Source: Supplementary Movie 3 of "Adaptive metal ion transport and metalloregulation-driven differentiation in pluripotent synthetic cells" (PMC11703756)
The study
The authors build synthetic cells from giant unilamellar vesicles (GUVs) of the lipid POPC, load them with metal-dependent enzymes stripped of their metal, and add ionophores, small molecules meant to carry one metal ion across the membrane. There are no living cells.

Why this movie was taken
The GUV holds three such enzymes: urease (needs nickel), galactose oxidase (needs copper) and phospholipase A2 (needs calcium; cuts fatty acid chains from phospholipids). Nickel, copper and calcium ions are all present outside. Ionophore C (ionomycin, for calcium) is added. Confocal fluorescence, single panel: membrane dye in purple/magenta; urease sensor, a pH-sensitive dye loaded inside the GUV, in cyan. The galactose oxidase sensor is not listed among the colours shown. The printed clock runs from 00:01:30 to 00:14:03 (read as h:min:s), about 3 s per distinct image; many frames are repeats. Whether clock zero is the moment of ionophore addition is not stated. Scale bar 10 µm.

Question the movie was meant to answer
What, if anything, happens to the GUV's membrane and its cyan contents over time after ionophore C is added with all three metal ions present?

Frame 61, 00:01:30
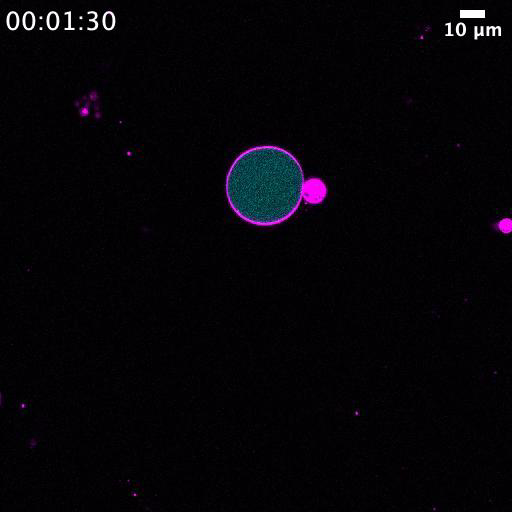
The GUV is a synthetic cell about 31 µm across: a POPC bilayer enclosing three enzymes stripped of their metals, so each should be idle until its ion arrives. The bilayer alone is nearly impermeable to nickel, copper and calcium, so selectivity rests on the ionophore. Ionomycin is known to swap one calcium ion inward for two protons outward (PMC5487341). Calcium should then activate phospholipase A2, which binds the membrane surface and cuts the sn-2 chain from POPC, leaving lysolipid and a free fatty acid, so this enzyme would attack its own container from within. Urease would instead make ammonia and raise the pH. In the paper's urease movie a sensor in the same role brightens when nickel ionophore meets urea, so here brighter should mean more alkaline, whether through urease or through proton export.

The GUV has just been disturbed. For over a minute it sat round with a sensor signal steady to within 1%, a baseline that also argues against noticeable bleaching. From 00:01:21 it deformed and was swept back and forth by 16–18 µm between frames, and a dense, dye-filled body about 10 µm wide arrived on its surface. That would fit solution being added, though no label marks it. The membrane is still thin and continuous, and the sensor fills the lumen evenly, only about 2% above baseline, with almost none outside.

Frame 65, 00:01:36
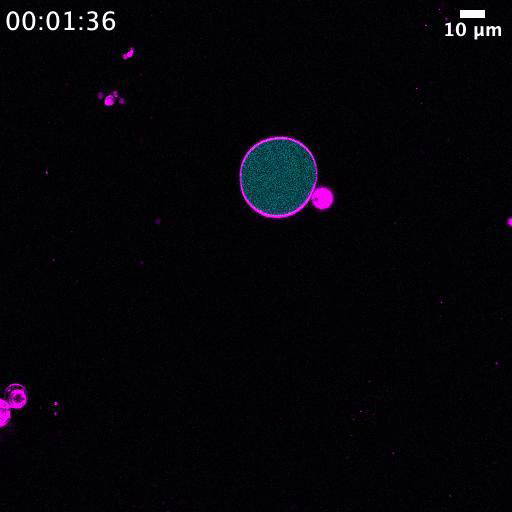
The GUV's lumen has begun to respond while its membrane stays sealed. The urease sensor, level before the disturbance, climbs to about 10% above its baseline within these six seconds, evenly across the lumen and with none appearing outside. A uniform rise without a change in vesicle size is not concentration by water loss; it most probably reports rising pH. Ionomycin exporting two protons for each calcium ion it brings in would do this, so the rise is an indirect hint that calcium is entering. Urease switched on by stray nickel could also alkalinise the lumen, if urea is present.

The GUV drifts about 6 µm, and nearby lipid clusters move broadly the same way as nested vesicles enter the field, so fluid flow is probably carrying them. The lipid body travels with the GUV while shifting around its rim, which suggests adhesion, with the pair rotating or the contact sliding over fluid membrane.

The contour is now slightly out of round and flatter near that contact. A bilayer with a little spare area could bend this way under flow or adhesion, so this is weak evidence for phospholipase activity.

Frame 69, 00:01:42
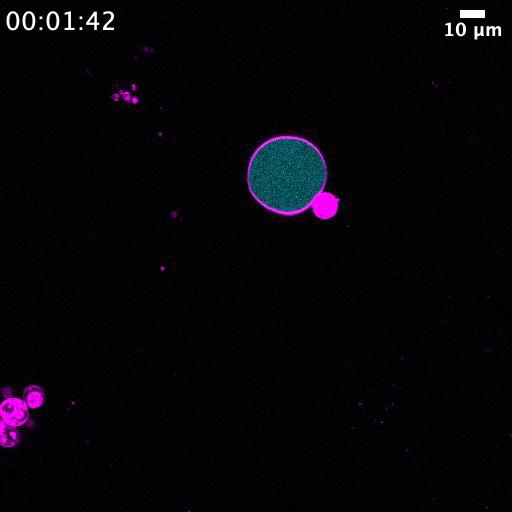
The lumen keeps responding: the urease sensor is now about 25% above its earlier baseline and rising by a few per cent at every time point, still even and confined. A steady rise across the whole lumen fits a pH shift driven by ion exchange over the entire membrane, as expected if ionomycin trades calcium in for protons out. It also makes leakage unlikely, since loss of sensor would dim it. Urease activity is not excluded.

The membrane is continuous, and the slight elongation noted earlier has largely relaxed, leaving a nearly circular outline flattened mainly beside the attached lipid body. A shape that recovers within seconds fits a fluid bilayer yielding to flow and adhesion better than progressive lipid loss to phospholipase A2.

The lipid body has moved about 10° further around the rim without detaching, which strengthens the case for adhesion but still doesn't separate rotation from sliding. Its larger profile probably reflects a different optical section, not growth.

The GUV drifts about 3.5 µm while the smaller lipid clusters travel about 7 µm the same way, so flow probably continues, with the GUV perhaps slowed by lying nearer the chamber floor.

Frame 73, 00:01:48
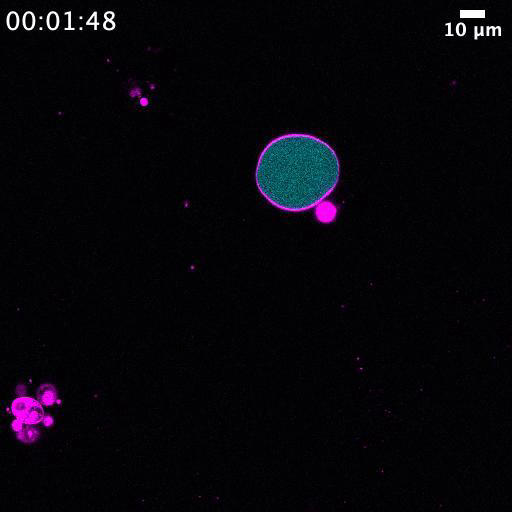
The GUV's lumen brightens further as its membrane goes slack. The urease sensor reaches about 40% above baseline, even and confined, so the presumed alkalinisation is still running and the barrier to this solute holds. Proton export by ionomycin remains the simplest cause; urease is possible.

The nearly circular outline has stretched over six seconds to about 33 by 30 µm, with gently flattened stretches, including one beside the lipid body. The relaxation noted earlier was therefore temporary. A shape that wanders like this implies low tension and some spare membrane area for the enclosed volume. Flow, adhesion or slight osmotic water loss could account for it. Lipid products of phospholipase A2 could also alter area or curvature, but nothing here singles out that enzyme. The membrane contour has no visible gap.

The attached lipid body moves about another 15° around the rim. Its profile shrinks from roughly 10 to 8 µm, supporting the earlier view that its apparent growth came from the optical section. The GUV and nearby vesicle clusters all drift about 4–5 µm the same way, so flow probably continues.

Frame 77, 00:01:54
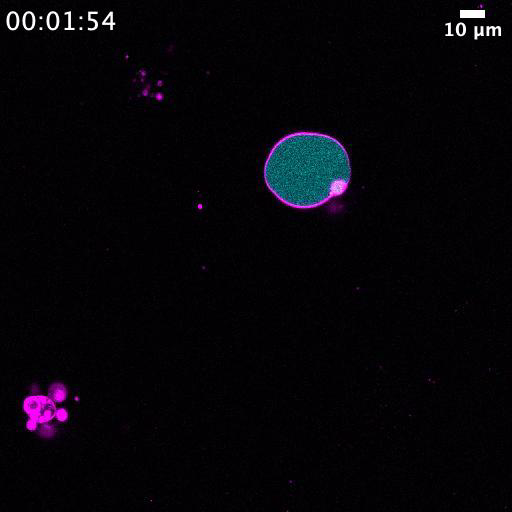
The sensor response in the lumen is now levelling off at about 48% above baseline, so whatever is alkalinising the GUV has nearly reached a new balance about half a minute after the disturbance. A calcium–proton exchanger would slow in this way as the gradients run down. The sensor stays even and confined, with no sign of leakage.

A second lipid-rich body appears at the GUV's inner face while the outer lipid body fades. At 00:01:51 both are visible on opposite sides of the membrane; by 00:01:54 the inner one is about 7 µm wide and the outer one is a faint blur. Because they coexist, this doesn't look like one body crossing the bilayer. More likely, rotation or tilting carries the outer body out of the optical section and brings in a neighbouring body already attached there.

The new body combines membrane-dye and sensor signal, so it could be a vesicle or lipid mass inside the lumen, or one just above or below that overlaps it optically. Inward budding driven by phospholipase A2 products remains possible, but its formation isn't seen. The GUV is slightly more elongated, about 34 by 29 µm, consistent with low tension.

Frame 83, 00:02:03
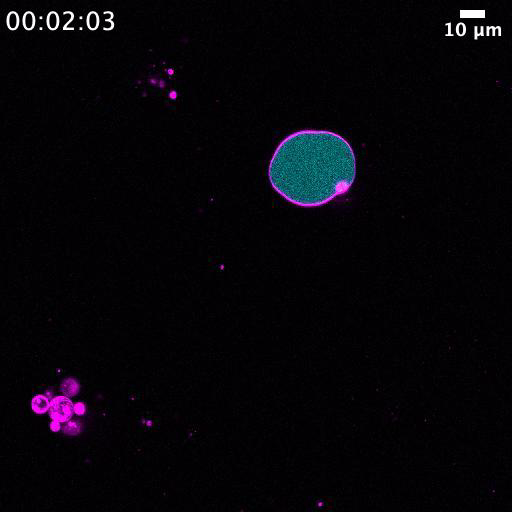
The lumen's sensor signal peaks here, about 53% above its starting level, and holds level over the last few seconds. The fast phase, probably proton export coupled to calcium entry, is therefore complete in roughly 30 seconds. If that reading is right, calcium is already inside and phospholipase A2 can be active from now on. Urease could produce the same direction of change, so this peak alone doesn't prove that it is silent. The sensor is even and confined, so there is no leak.

The GUV now keeps its slack shape instead of rounding up as it did earlier. Its outline stays near 34 by 29 µm for nine seconds, with gentle flattening along several stretches. That suggests lasting spare membrane area, perhaps from slight osmotic water loss. Early phospholipase A2 products could contribute, but without progressive shape change or membrane loss they can't be singled out.

The body at the inner face barely moves around the rim, while its profile shrinks to about 5–6 µm and the outer body nearly vanishes. Slow tilting through the optical section still fits best, and nothing shows budding. Nearby vesicle clusters drift about 6 µm but the GUV only about 2 µm, so floor contact or drag probably holds it back.

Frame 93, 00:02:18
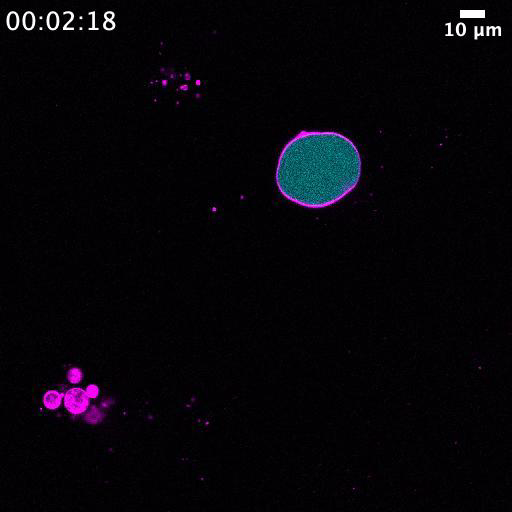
The GUV holds its raised sensor signal: about 50% above baseline, even and confined, with a drop of only about 1% from the peak. The lumen thus sits at a new, probably more alkaline balance, and the barrier is intact.

The bodies associated with the membrane keep changing. The body at the inner face dims within three seconds and is lost from the focal plane by 00:02:12, leaving a faint haze where it sat. From 00:02:15 a small membrane-dye-rich thickening, about 4–5 µm wide, appears on the outer face roughly 150° around the rim, beside a flattened stretch. Rotation could explain both by carrying one attached body out of focus and bringing another in. Local membrane remodelling by phospholipase A2 products is possible, but the thickening alone cannot show it.

The GUV holds its slack shape near 34 by 29 µm, so there is no progressive membrane loss.

The neighbouring vesicle cluster drifts about 7 µm as its members shift in and out of focus, so tilting in the flow is plausible there too. The GUV again lags at about 2.5 µm.

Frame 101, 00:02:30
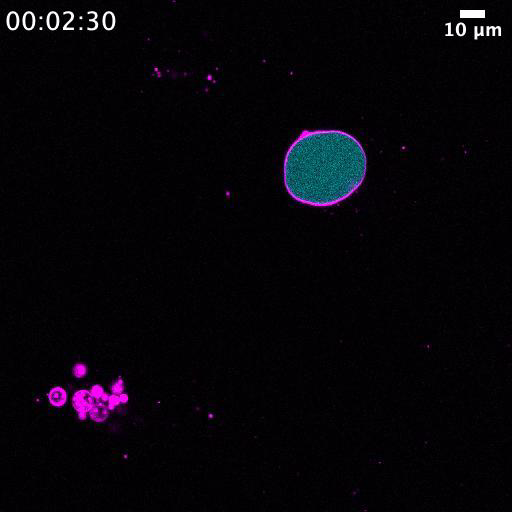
The GUV's raised sensor signal has started to fall, by about 4% from its peak, while the lumen stays evenly filled. The signal was flat before the disturbance under the same imaging, so simple bleaching is an unlikely cause. Fatty acids released by phospholipase A2 would add acid and reverse the earlier pH rise; protons slipping back in or a slow leak of sensor could look the same. The fall is still small, but it is the first change in the direction that lipid cutting predicts.

The GUV remains a sealed, slack compartment with a continuous membrane and an outline near 34 by 29 µm. Any lipid cutting has not yet cost the bilayer noticeable area.

The membrane thickening stays about the same size and shifts only a few degrees around the rim, while a faint haze persists at the opposite inner face. Any rotation has therefore almost stopped.

The neighbouring vesicle cluster reveals more small members, which sharpen gradually as if settling or tilting into the focal plane rather than newly forming. That cluster and the GUV both drift only about 2.5 µm, so the GUV's earlier lag was not constant; flow has probably slackened.

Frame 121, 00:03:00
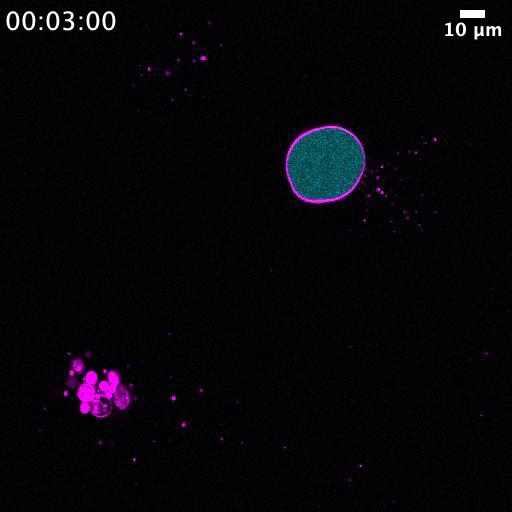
The GUV's sensor signal keeps falling, now about 15% below its peak but still about 30% above the starting level, while the lumen stays even and the membrane continuous. A smooth, uniform fall over tens of seconds fits gradual acidification better than a rupture. Fatty acid released by phospholipase A2 would do this, and slow sensor leakage cannot be separated from it here. In the paper's urease movie the raised signal instead holds for about 20 minutes, so this decline is not a fixed property of the sensor.

The outline is slightly rounder, about 32 by 29 µm, but still gently flattened in places, so the bilayer is probably still slack. The outer membrane thickening shrinks by 00:02:36 and is gone from the section by 00:02:42, and the inner haze fades too. Slow tilting or a focus shift could remove both.

Small membrane-dye-positive particles gather beside the opposite flank of the GUV, becoming numerous from 00:02:48. Fragments shed by phospholipase A2 are possible, but none is seen leaving the membrane. Some appear first at a distance, and particles also increase near the vesicle cluster, so lipid debris drifting or settling into focus is likelier.

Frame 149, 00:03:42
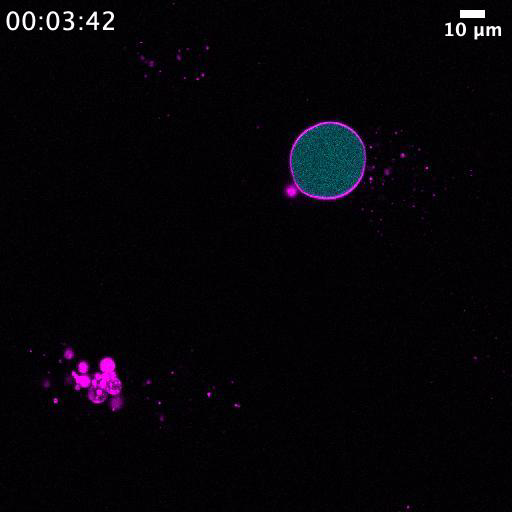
The GUV is losing its visible slack while its sensor signal continues to decline. The flattened stretches smooth out over these 42 seconds, leaving a nearly circular outline about 31 by 29.5 µm; the long axis shortens while the short one barely changes. The bilayer has probably become tauter because spare area is used up. Phospholipase A2 could do this if its products leave the membrane, but water entry, weaker flow or a different optical section would look similar. The sensor is about 25% below its peak, even and confined, and falls more slowly than before. Acid from lipid cutting or a slow leak both still fit, and nothing points to ammonia now being made faster than protons return.

Two membrane-dye-positive bodies come into focus on the outer face by 00:03:21. One brightens and then travels about 50° around the rim between 00:03:30 and 00:03:42. The other moves toward it from the opposite direction before fading. Rigid rotation alone cannot make them converge, so at least one is probably sliding over the fluid membrane or drifting beside it, which weakens my earlier preference for rotation. Neither body is seen budding from the bilayer.

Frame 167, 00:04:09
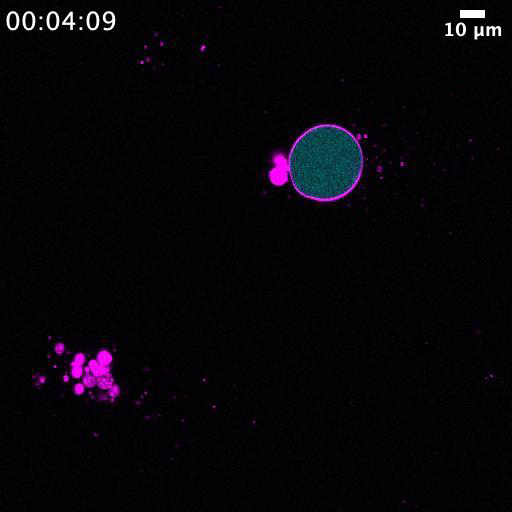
The GUV's sensor signal drifts down further, to about 30% below its peak, while preformed lipid bodies rearrange on its outer surface. The lumen is still even, with no gap in the membrane and no sensor visible outside, so slow acidification or slow leakage continues rather than any sudden failure. The section is about 30.5 by 29 µm, an average loss of about 2% in diameter that is too small to separate lipid removal by phospholipase A2 from a shift in optical section.

The outer body appears to grow from about 5 to 8 µm, mostly within the first six seconds, as it moves about 25° around the rim. A second body emerges as a faint blur, sharpens, dims and then brightens again until the two touch. Focus shifts explain this better than growth from the GUV: if the larger body is solidly lipid-filled, it holds more than ten times the lipid in the whole GUV bilayer. The pair probably rolls or slides while adhering to the membrane.

The GUV drifts only about 1 µm and the vesicle cluster about 3 µm in a different direction, so the shared flow has mostly subsided.

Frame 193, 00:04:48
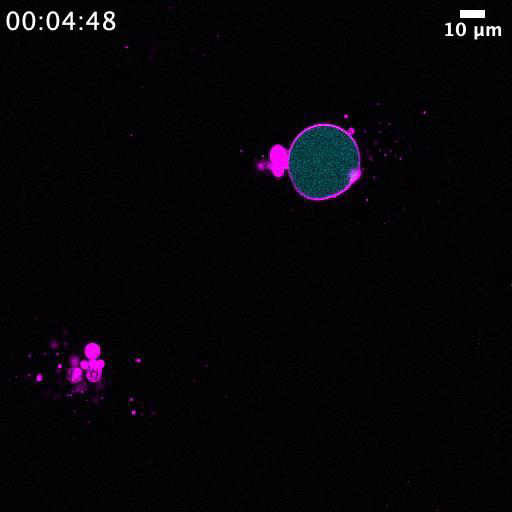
The GUV's sensor signal falls past the level it had before the disturbance, crossing it at about 00:04:42. Loss of the earlier pH gain alone would stop at that level, so the lumen is either becoming more acid than it began, as fatty acid release by phospholipase A2 could make it, or losing sensor slowly. It remains even and confined.

The membrane deforms again where a lipid-rich body gathers at the inner face. The body is faint at 00:04:24, brightens over about 12 seconds and ends roughly 5 µm wide, touching the rim on the side opposite the outer pair. The contour flattens beside it, and the section measures about 30 by 28.5 µm. Some slack therefore remains, so the tautening I inferred at 00:03:42 was temporary or partly an effect of focus.

Phospholipase A2 products could fold or bud the bilayer inward here. However, the body emerges within the lumen outline before meeting the rim, so a preformed body tilting into focus, inside or overlapping the GUV, fits at least as well.

The outer pair reorients and a smaller body joins it. The vesicle cluster loses members from focus and drifts about 5–6 µm while the GUV moves less than 1 µm, so the GUV is probably held by the floor.

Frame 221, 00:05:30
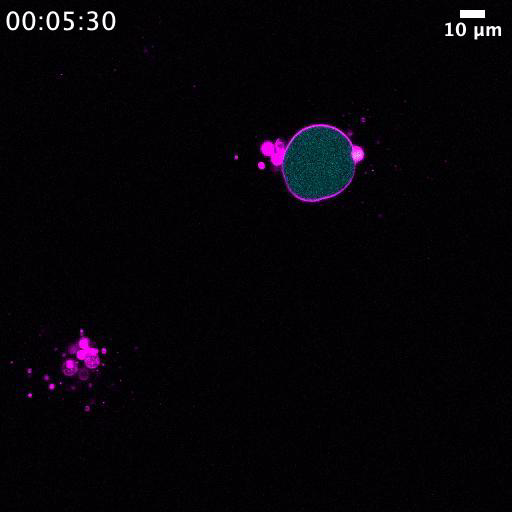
The body beside the GUV now proves not to be confined to the lumen. Within six seconds it brightens and straddles the membrane. It then travels about 35–40° around the rim and ends up mostly outside, so the inner-face position at 00:04:48 was probably optical overlap. It still combines membrane-dye and sensor signal and sits in a shallow dent, with the flank below flattened. An adhering vesicle carrying sensor fits best. Outward budding driven by phospholipase A2 products is possible, but no neck is resolved.

The GUV's section has also shrunk slowly: its long axis is about 31 µm against 34 µm at 00:02:03, while its short axis has stayed near 29 µm. Gradual lipid removal, osmotic water loss, a rounder third dimension or a section away from the equator could each explain this.

The sensor is even and confined but about 10% below its starting level and 41% below its peak, so the slow acidification or leak continues. The other outer cluster separates into distinct members, one ring-like, so it includes at least one hollow vesicle rather than only solid lipid.

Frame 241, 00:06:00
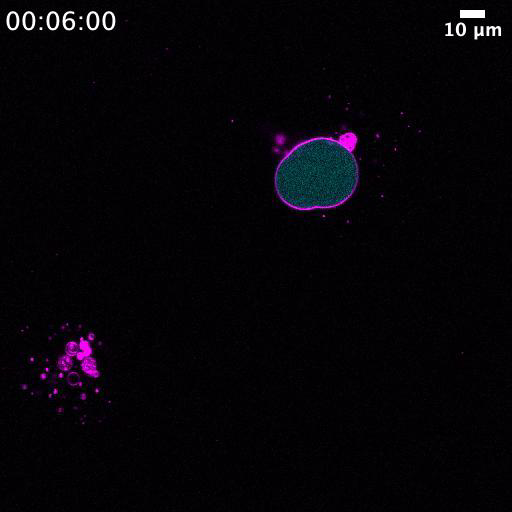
The GUV is visibly floppy again: its membrane first flattens, then bends into a shallow inward dent on the side away from the attached bodies. The dent builds over the first 15–20 seconds, and between 00:05:48 and 00:06:00 the outline elongates to about 34 by 28 µm. An inward curve with no visible body pressing on it shows spare area for the enclosed volume. Osmotic water loss or flow on a slack bilayer could explain it. Lysolipid building up in the inner leaflet through phospholipase A2 would also favour inward bending, but the dent alone cannot identify the enzyme.

The larger section weakens my shrinking trend at 00:05:30, which probably reflected tilt or optical section more than lipid loss.

In those last 12 seconds the outer cluster fades from focus, and the sensor-carrying body gives way to a lobed, membrane-rich one, consistent with the assembly tilting as the GUV drifts about 4 µm. The urease sensor is even and confined but now about 45% below its peak, falling smoothly with no jump as the membrane deforms. The dent therefore did not open a large leak; slow acidification or slow sensor loss simply continues.

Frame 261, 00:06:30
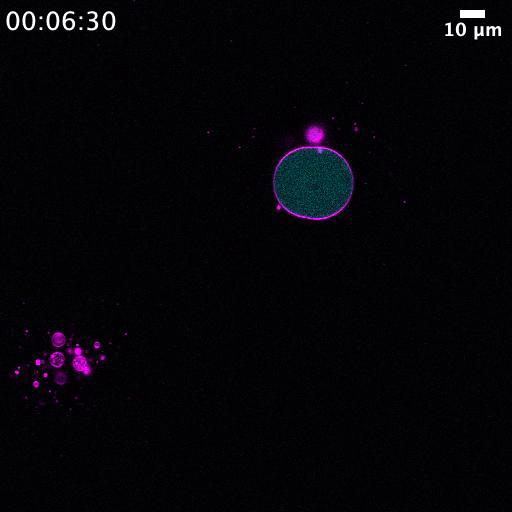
The GUV's membrane recovers from its dent while the compartment stays closed. Most of the inward curve opens within six seconds; a slight notch then fades, leaving an outline near 32 by 29 µm, still flattened beneath the attached body. This quick reversal favours a slack bilayer yielding to flow or adhesion, and weakens the idea of lysolipid steadily building up in the inner leaflet.

The lobed outer body separates into two profiles and is replaced by one round body about 8 µm wide. Its brighter rim and sensor-tinged interior suggest a vesicle tilting into focus; it later blurs rather than visibly fusing. From about 00:06:09 a spot about 2 µm wide, combining membrane dye and sensor signal, persists at the inner face below it. An inward bud driven by phospholipase A2 products is possible, but a small vesicle inside or overlapping the GUV fits as well.

The urease sensor is even and confined, but at about half its peak brightness and 22% below its starting level. Such a slow, steady decline fits continuing acid release or a slow leak through a membrane that still looks whole; it gives no sign of ammonia production gaining the upper hand.

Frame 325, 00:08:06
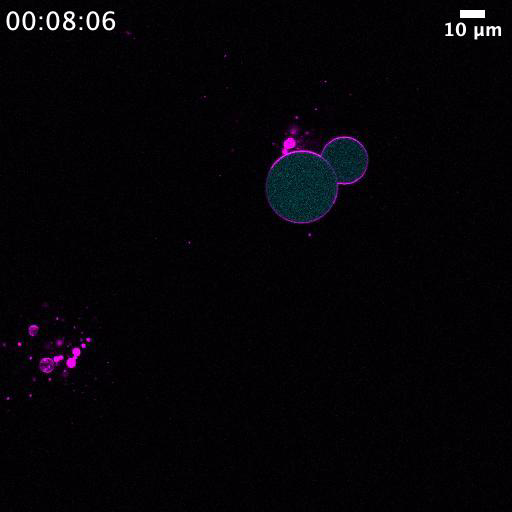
The GUV turns from one slack compartment into two joined lobes, the first lasting reorganisation here. It snaps from a flattened outline to a circle 30 µm across within about three seconds at 00:06:33, and the small spot at its inner face vanishes at the same moment. The rim looks smooth until a grainy patch appears on one flank at 00:07:00; by 00:07:06 this has become a sensor-filled cap. The lobe widens to about 14 µm by 00:07:18 and 19 µm by 00:08:06 while the main body narrows to 28.5 µm.

Outward budding fits: spare membrane goes into the lobe, leaving both parts round and taut. However, the lobe gains over twice the area the main body loses, so much of it was probably already there. It may have budded above or below the section when the GUV snapped round, then swung into view; a preformed partner is also possible.

Phospholipase A2 could drive budding if fatty acids flip outward and expand the outer leaflet. It isn't required: the paper's urease movie shows two-lobed GUVs without the phospholipase, and urease-driven pH rise buds POPC/oleic acid vesicles (PMC8306738).

The main contour continues across the junction, so the lumens are probably partitioned. The lobe is only about 10% dimmer than the main body, whose sensor has fallen to about 40% of its peak.

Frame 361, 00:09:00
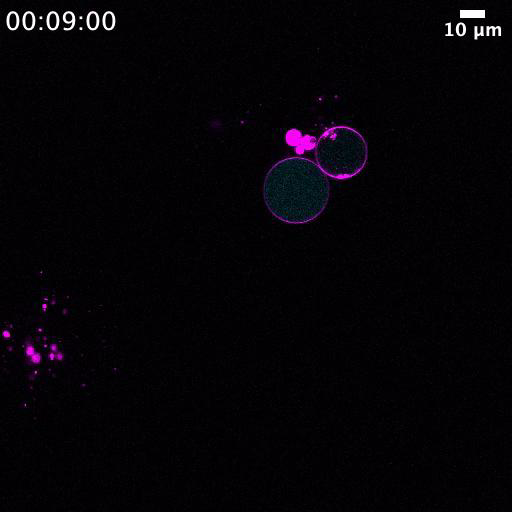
The synthetic cell's barrier now fails in both compartments, fastest in the smaller lobe. After minutes of slow decline, the sensor begins to drop steeply in both at about 00:08:42. By 00:09:00 the lobe keeps roughly a third of its signal and the main body about two thirds. The lobe fades with a time constant near 20 s and the main body near 40 s, so the two lumens no longer mix freely, and bleaching or focus alone cannot explain it. With no gap visible in either contour, leakage through small, perhaps transient, pores fits better than bursting. Acid from released fatty acids would also dim the sensor, but this tenfold acceleration suggests a new route out.

The membrane reorganises just beforehand. The broad junction narrows to a point by about 00:08:30; it then brightens and thickens at 00:08:33–00:08:42, and the two bodies part to a small contact, leaving lipid-rich clumps on the smaller vesicle. Phospholipase A2 products could destabilise the bilayer this way, making calcium-driven lipid cutting more plausible, though neighbouring lipid bodies also move in.

The main body shrinks to about 26 µm as the lobe reaches 20 µm. If these are equators, total volume falls by over 10%, so solution is being lost, not just moved between lobes.

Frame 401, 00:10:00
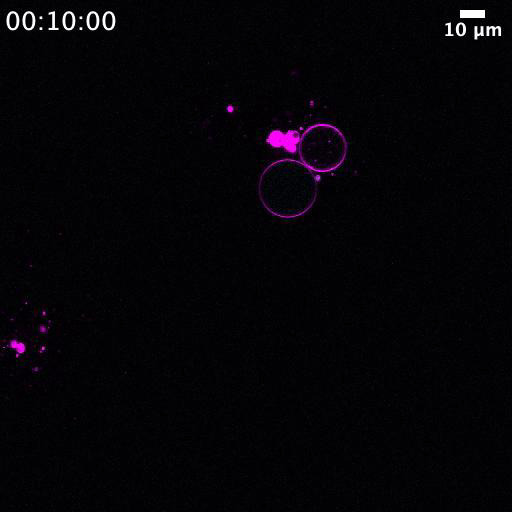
Both joined compartments are now losing membrane and contents together, the strongest sign yet that phospholipase A2 is consuming its container. The main body shrinks steadily from about 26 to 23 µm. The smaller vesicle holds near 20.5 µm until about 09:30, then falls to about 18.5 µm, so its earlier growth has reversed. Taken as spheres, they lose roughly a quarter and a sixth of their area. Both stay round, whereas water loss alone should leave slack. Lipid is probably leaving as soluble products or small fragments while solution escapes, although a shift off the equator could account for some of the shrinkage.

The sensor fades gradually to near background in the main body too. Shrinkage of a sealed lumen should concentrate it, so leakage through small pores fits, with acid quenching still possible. Neither contour shows a gap. Once the sensor has escaped, a dark lumen can't prove urease is silent.

The smaller vesicle's lipid clumps disperse by about 09:30, while its contour becomes more uniformly bright, perhaps as clump lipid spreads or membrane dye concentrates.

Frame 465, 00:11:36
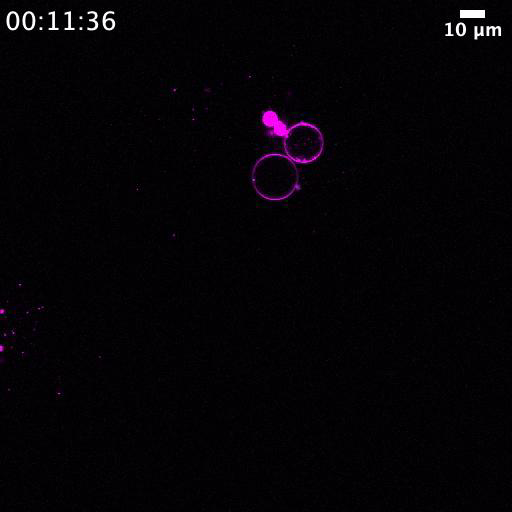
Both compartments keep shrinking without bursting, which makes progressive lipid removal by phospholipase A2 the leading explanation. The main body narrows steadily from about 23 to 18 µm and its partner from about 18.5 to 15.5 µm. As spheres, they lose roughly a third of their membrane area and 40–50% of their volume. Both stay round and unbroken, so the bilayer probably reseals as lysolipid and fatty acid depart and solution escapes. Sharp contours, and an attached lipid body that keeps its roughly 6.5 µm width, weaken the off-equator explanation.

The main contour becomes brighter, perhaps because the membrane dye is retained as lipid leaves. In the smaller vesicle, dye-positive specks multiply and its rim turns grainy; these could be inward buds, fragments or product-rich aggregates, though their formation isn't resolved.

The main body's last faint sensor signal disappears, consistent with continued leakage, so the sensor can no longer report urease activity.

